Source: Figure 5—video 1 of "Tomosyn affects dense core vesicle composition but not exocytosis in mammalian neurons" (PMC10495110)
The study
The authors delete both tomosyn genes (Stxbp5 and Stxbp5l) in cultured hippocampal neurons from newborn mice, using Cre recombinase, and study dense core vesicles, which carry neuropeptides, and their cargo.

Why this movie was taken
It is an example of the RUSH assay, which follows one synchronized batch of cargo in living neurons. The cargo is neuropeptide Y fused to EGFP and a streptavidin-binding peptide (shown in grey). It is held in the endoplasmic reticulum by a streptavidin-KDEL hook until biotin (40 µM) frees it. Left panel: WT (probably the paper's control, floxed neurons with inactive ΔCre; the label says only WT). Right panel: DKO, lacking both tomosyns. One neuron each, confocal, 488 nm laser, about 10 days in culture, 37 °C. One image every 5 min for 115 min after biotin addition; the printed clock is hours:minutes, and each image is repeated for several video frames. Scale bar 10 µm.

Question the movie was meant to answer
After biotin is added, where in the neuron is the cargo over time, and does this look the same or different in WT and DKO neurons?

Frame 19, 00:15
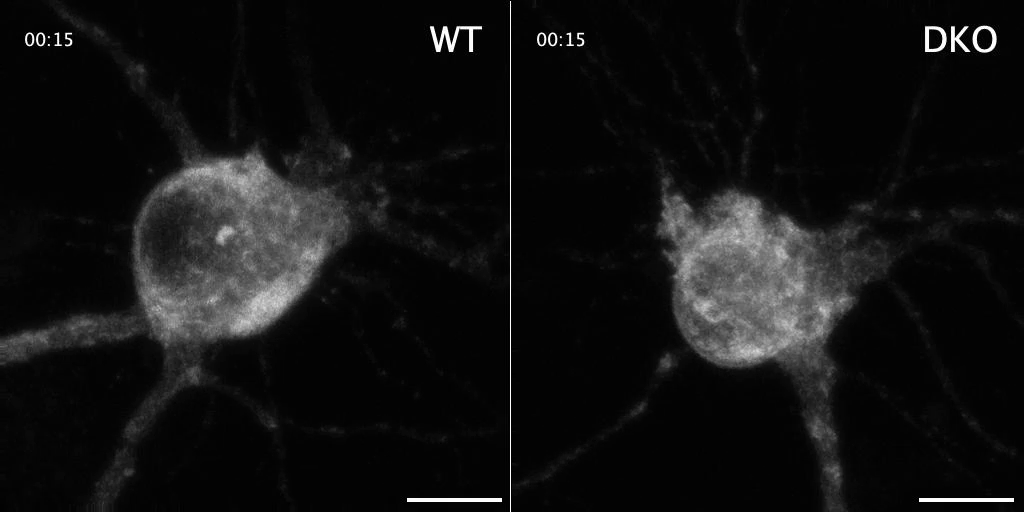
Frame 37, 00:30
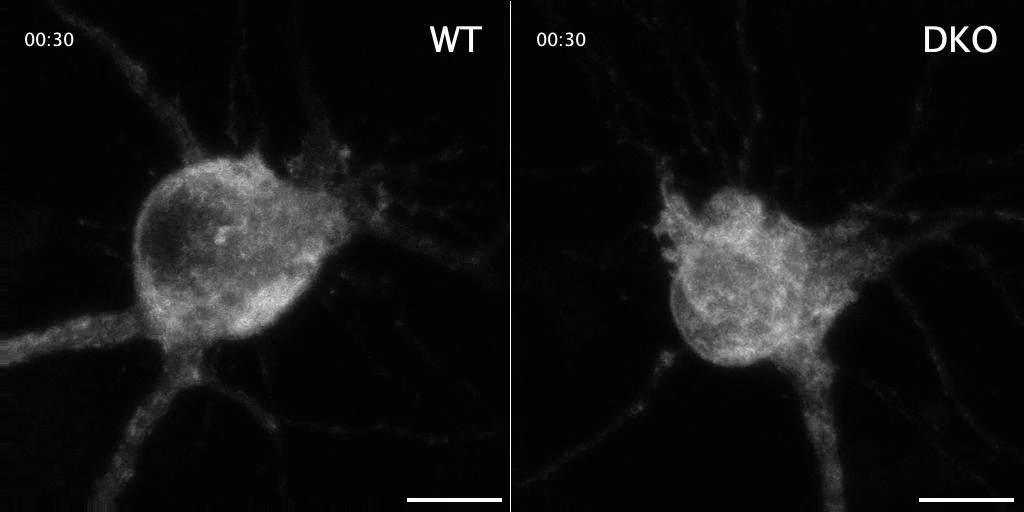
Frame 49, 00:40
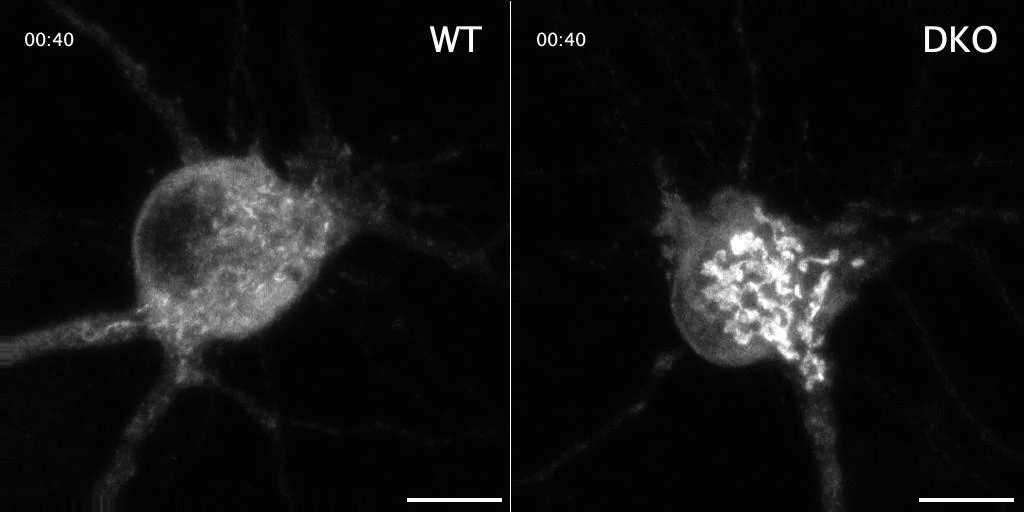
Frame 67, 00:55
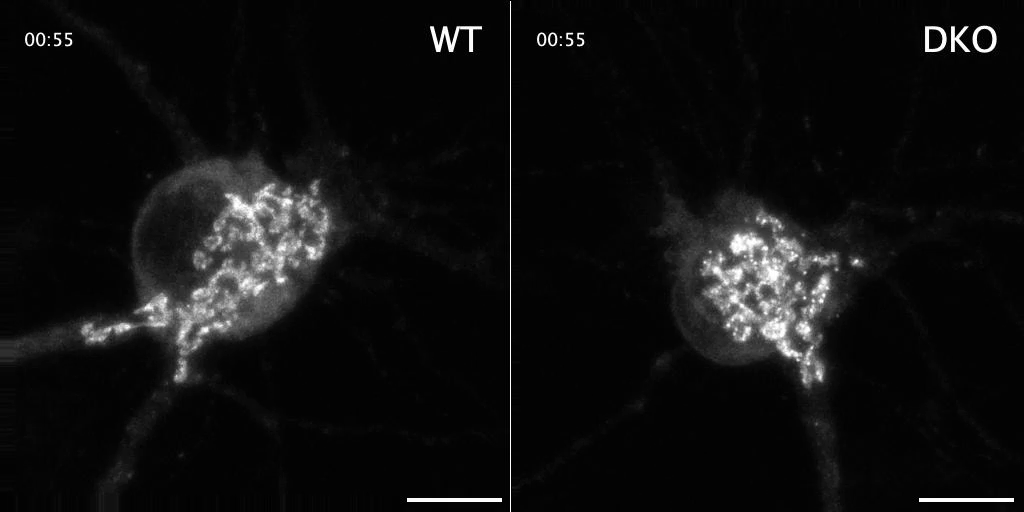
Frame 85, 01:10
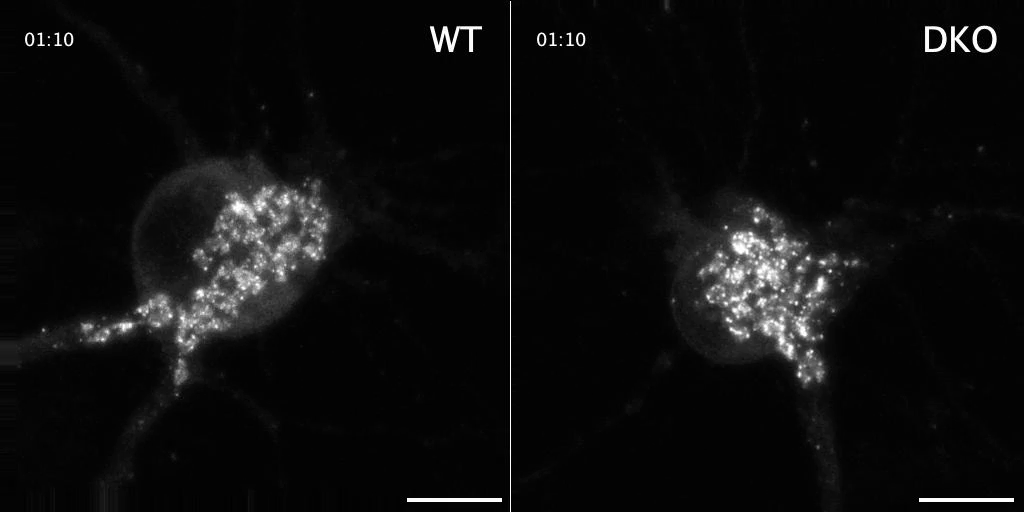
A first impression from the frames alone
Dendritic ER empties without local Golgi elements lighting up. The thick dendrites carry clear ER haze until about 00:30–00:40, then dim strongly by 00:45–00:50 with the soma. No ribbons or clear set of puncta appear beyond the dendrite base in that period. The dendritic cargo may therefore travel back to the soma or base, by diffusion in the ER or in fast pre-Golgi carriers, before Golgi entry. That would make central Golgi processing dominant for this peptide. Dim local carriers could be missed.

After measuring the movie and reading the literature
Dendrites lose released cargo without bright local Golgi
After a neuropeptide is freed from the endoplasmic reticulum, the dendrite stretches nearest the cell body gradually lose it in both filmed neurons while the central Golgi fills, and no bright Golgi-like spots appear beyond the bases of four thick dendrites, but the movie cannot show where the dendritic cargo went.

What cannot be concluded comes first. The proposal that dendritic cargo travels back to the soma needs cargo labelled by origin, organelle markers and faster imaging; the movie has none. The one spatial test possible, whether the near half of a dendrite empties before the far half, gave no support: 3 of 10 neurites. Diffusion over such short stretches might hide a gradient, so this does not refute it.

What is seen: before biotin the neuropeptide fills the endoplasmic reticulum of soma and dendrites. Afterwards all 10 measured neurites, in 2 of 2 neurons, dim. The loss is gradual: 22-34% in WT and 36-46% in DKO at 45-50 min, so 'strong' dimming by then fits only DKO. Half-loss comes later than in the somatic ER in 10 of 10 neurites, by 0.4-9.8 min. Bleaching or defocus is unlikely, because summed signal is flat to 60 min in WT and within 8% to 45 min in DKO, with stable dendrite width.

In 0 of 4 thick segments did a spot exceed the pre-release maximum at 40-60 min, while Golgi at the dendrite bases is obvious. The limit is coarse: injected spots of 80 grey were nearly always found, those of 40 grey or less mostly missed. Texture rose slightly above the pre-release range in 2 of 4 segments, which leaves room for dim local carriers, and 80 or more puncta per segment would be invisible. Golgi reaches about 7 um into one WT dendrite, so 'base' is not sharp.

The signal budget agrees with transfer to the soma in WT, where soma gain and neurite loss are of similar size, but does not close in DKO, where the soma gains far more than visible neurites lose (computed). Saturation, optics or unseen dendrites may explain this.

I put drainage to central or base Golgi at about 50%, dim local exit at 30%, both at 15%.

The source paper shows these cells in Figure 5E but quantifies only the Golgi mask; supplements 1 and 2 do not address the point. The nearest study, on GluA1, did the photoconversion: only 12.9% of dendritic cargo returned to the soma (PMC5624785). GluK2 RUSH loads dendritic outposts (PMC5489663). The long-haul route and scarcity of dendritic Golgi are already reviewed (PMC4595659, PMC7726432).

Verdict: a largely expected picture. What remains new is small: NPY, two neurons, proximal dendrites, no bright local elements. Whether a soluble peptide differs from receptors is a question, not a finding.

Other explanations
1. Local exit into many dim ERGIC or satellite structures: about 30%. For: no gradient in 7/10 neurites; slight texture rise in 2/4 segments; puncta of 40 grey or less are mostly invisible; photoconversion shows this for GluA1 (PMC5624785). Against: dendritic signal falls rather than staying in place, unless it is carried out of view or quenched. Untested: markers.
2. Both routes in similar share: about 15%. Fits all data.
3. Bleaching or defocus: under 5% up to 60 min in WT and 45 min in DKO. Against: flat total, stable width and registration. For: some ROIs vary by up to 15-25% at 30 min. After 60 min the total falls to 0.45, and late dimming cannot be assigned.
4. A few Golgi outposts as bright as those at the bases, in the four segments: disfavoured by 0/4, but not excluded in the thin neurites or beyond the field. Dimmer outposts are not excluded.

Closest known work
NEAREST: PMC5624785 (opened in passages). It ran the decisive photoconversion for GluA1 in cortical neurons: 12.9 +/- 3.0% of dendritic cargo returned to the soma (n=9 neurons), most entered local organelles; Golgi markers in a small minority of branches, usually proximal. Same: synchronised ER release in dendrites. Differs: membrane receptor, opposite dominant route. It also used a soluble 4xFM-mCh cargo, found in dendritic Rab11 carriers at 2.5 h.
PMC4595659 (opened in passages): review that already draws 'long-haul' transport from dendritic ER to somatic Golgi; outposts in about 18% of dendrites; BDNF can use both routes. Same: proposed route. Differs: not NPY.
PMC5489663 (opened in passages): RUSH of GluK2 in hippocampal neurons, dendritic outposts loaded at 30 min. Same assay, local route, membrane cargo.
PMC7726432 (opened in passages): review; rodent Golgi extends into the primary dendrite, stacked outposts mostly proximal.
PMC6491034 (opened): RUSH of CB1R; passages read do not address this.
PMC6740539 and PMC5321479: not in the open collection.
LEFT AS NEW: only that, for NPY in two neurons, proximal dendrites empty without bright local elements.

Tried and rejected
Bleaching, drift and defocus as the main cause. Near-to-far emptying: first thirds (partly contaminated by Golgi and panel edge), then clean halves: near half dimmer in 3/10, so no support. Peak count above 10 grey abandoned because ER texture passes it. Strict peak threshold insensitive to 40 grey or less; texture test with simulated puncta added, rising slightly in 2/4 segments. WT versus DKO timing not interpreted: one cell each.

